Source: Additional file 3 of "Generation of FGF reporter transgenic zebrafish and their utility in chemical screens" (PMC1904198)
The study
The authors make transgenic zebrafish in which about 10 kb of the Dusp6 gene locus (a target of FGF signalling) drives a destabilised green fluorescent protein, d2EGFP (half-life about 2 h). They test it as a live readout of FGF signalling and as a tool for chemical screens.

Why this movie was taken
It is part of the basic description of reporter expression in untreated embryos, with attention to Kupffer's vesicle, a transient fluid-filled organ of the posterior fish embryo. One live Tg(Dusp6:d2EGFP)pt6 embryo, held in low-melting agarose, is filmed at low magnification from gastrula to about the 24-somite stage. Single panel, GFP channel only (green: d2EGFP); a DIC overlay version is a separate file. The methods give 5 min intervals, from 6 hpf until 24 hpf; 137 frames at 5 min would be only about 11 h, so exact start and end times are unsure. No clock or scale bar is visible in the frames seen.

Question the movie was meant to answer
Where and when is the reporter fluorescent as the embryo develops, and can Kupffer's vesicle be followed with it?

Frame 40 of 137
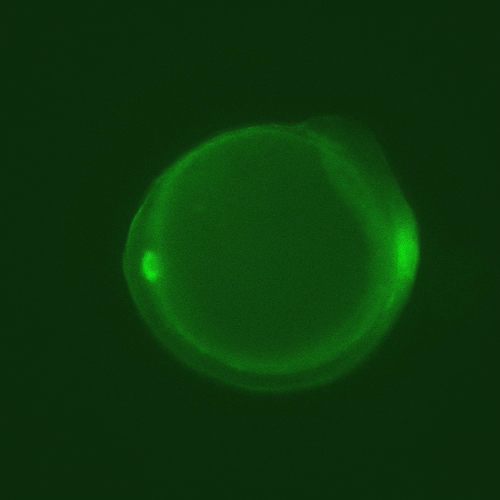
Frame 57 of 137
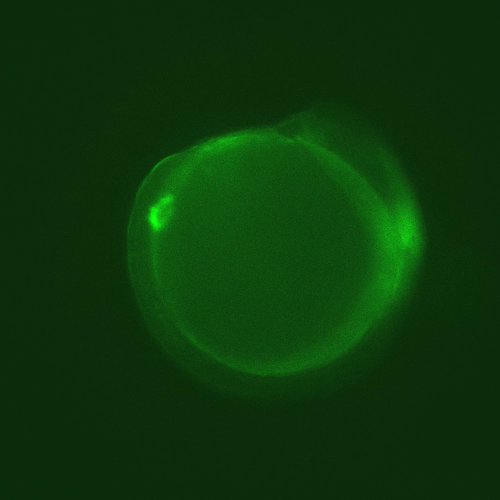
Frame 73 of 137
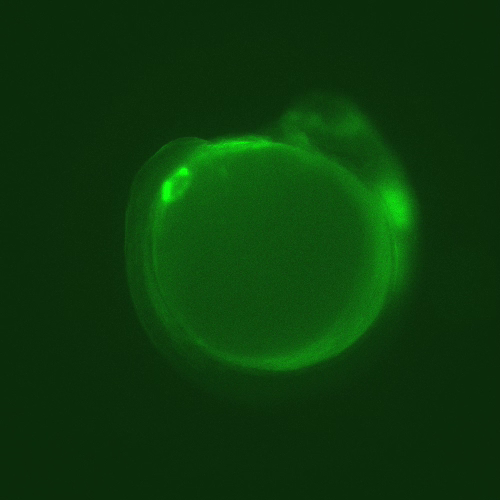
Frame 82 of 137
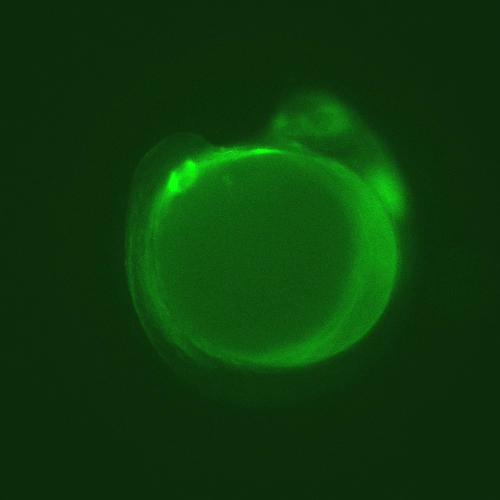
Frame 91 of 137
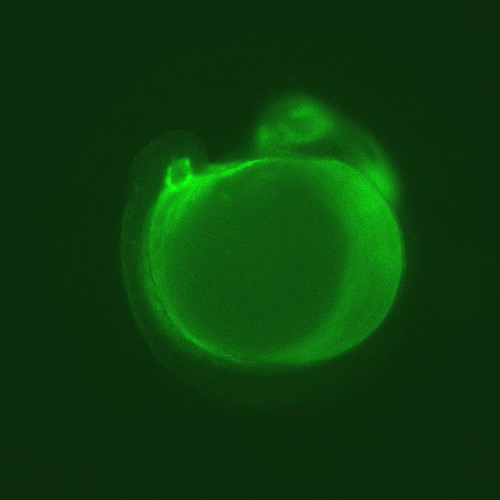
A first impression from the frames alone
Vesicle cells shine intensely while the surrounding tailbud is nearly dark. Frames: from lumen opening to the last clear view of the remnant, the vesicle wall is much brighter than the tailbud bulge enclosing it, which is often only a faint outline. Established knowledge: the zebrafish tailbud and presomitic mesoderm receive strong FGF input, and Dusp6 is a target there, so a pure FGF readout would be expected to light the tailbud too. Inference: the roughly 10 kb Dusp6 fragment may over-report in forerunner-derived cells or lack a tailbud element. Alternatively, vesicle cells may accumulate or retain more d2EGFP, or the tailbud may be out of focus or below the display range. This affects how vesicle brightness should be read in a screen.

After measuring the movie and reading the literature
Reporter lights Kupffer's vesicle but skips the tailbud
In this fish line a green FGF sensor lights the cells of a small tail organ, Kupffer's vesicle, but leaves the growing tail tip around it almost dark, a gap the authors report themselves and attribute to missing control DNA in the transgene.

The cause is untested: no enhancer assay, larger fragment, decay measurement or endogenous dusp6 and phospho-ERK comparison at vesicle stages is available here. What follows separates what is seen from what is inferred.

Seen. From lumen opening to the last clear view, the wall of Kupffer's vesicle and later its remnant outshine the tissue outward from it by more than 3-fold in 91 of 91 frames and by more than 4-fold in 90. Clipping affects 80 of those frames, so most ratios are lower limits. A second embryo, Additional file 2, gives more than 3-fold in 21 of 21 late frames. That makes two embryos of one line; Additional file 4 is the same recording as the main movie. The DIC overlay shows a sharply focused tailbud around the bright vesicle, and faint dots are resolved in the dorsal tail, so focus alone does not explain it.

Some measurements cut the other way. The tail is dim, not black: 14-43 levels above empty field, against 4-7 just outside the embryo late on. The tail tip slightly exceeds the trunk flank in 9 of 14 frames. Tissue near the remnant brightens again after frame 112, from a median of 26 to 37-39, where head haze, spreading vesicle cells and blur are mixed. Weak tailbud expression is therefore not excluded.

Explained in print. The authors write that dusp6 and FGF activity are documented in tail bud and somites, yet neither d2EGFP mRNA nor protein was detected there, and propose that the 10 kb fragment lacks the relevant enhancers. They state that ten founder lines gave the same pattern, against an insertion effect. Erk activity in the zebrafish presomitic mesoderm is shown independently, so a dim tail here cannot be read as lack of FGF signalling. This supports the first reader's missing-element idea as the likely one. It does not support over-reporting by vesicle cells: the authors cite fgf8 in their precursors and loss of the vesicle in about 30% of fgf8 mutants. Protein retention or dense packing may add brightness.

One loose end: Fig. 2A appears to show a posterior mRNA patch at bud stage, and the published 24 hpf mRNA panels leave out the tail tip. The gap may thus be stage-dependent, but the movie cannot show this.

For screening, the effect is limited: the inhibitor assays began at 24 hpf and were judged on head structures. The nearest paper is the source itself; only the measured ratio is added.

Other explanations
1. Focus, haze or display artefact as the whole cause: about 5%. For: clipping in 80 of 91 frames, blur at f126-130. Against: tailbud in focus in DIC, weak dots resolved, >3-fold in all 91 frames, repeated in a second embryo. Clipping understates the contrast.
2. Retention of d2EGFP, or a dense epithelium seen edge-on, as main cause: about 12%. For: precursors were already bright and the remnant stays bright after collapse. Against: 2 h stated half-life versus about 7.5 h of brightness over 91 frames if frames are 5 min apart (Methods; real timing unsure); tailbud mRNA reported absent. Needs a decay measurement; not possible with these movies.
3. Truly higher FGF input in the vesicle than the tailbud as sole cause: about 3%. Against: Erk activity and ppERK gradients in zebrafish presomitic mesoderm (PMC5847612; PMC6063364). Neither paper compares with the vesicle in the passages read. FGF is plausibly active in the vesicle too, so over-reporting there is unsupported.

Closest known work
Nearest: PMC1904198 (opened), the source: same line, same movies, same contrast and same missing-enhancer explanation. What is left as new is only a number for the contrast (>3-fold in 91 of 91 frames, mostly a lower bound).
PMC5847612 (opened in passages): live Erk activity in zebrafish presomitic mesoderm; shows FGF/Erk acts where this reporter is dim; no comparison with the vesicle or this line in the passages read.
PMC6063364 (opened in passages): ppERK along the presomitic mesoderm at 14-26 somites; same implication, curved tail bud excluded from length conversions.
PMC6099644 (opened in passages): pt6 line screened at 24-30 hpf by head GFP; no vesicle-tailbud comparison in the passages read.
PMC12211557 (not opened, abstract only): vesicle-derived cells in tail formation; different question.

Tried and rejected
Focus or display artefact as whole cause: rejected. Automatic tracking after f99: discarded, it moved onto the yolk. Additional file 4 as a replicate: rejected, same recording. My earlier statement that the tail tip is no brighter than the flank: withdrawn, slightly brighter in 9 of 14 frames. A steady decline of tail signal: rejected, it rises after f112. Vesicle over-reporting: no test available. Checking tail mRNA in the figures: not possible at vesicle stages. Searches found no later paper mapping a dusp6 tail enhancer, which does not prove there is none.

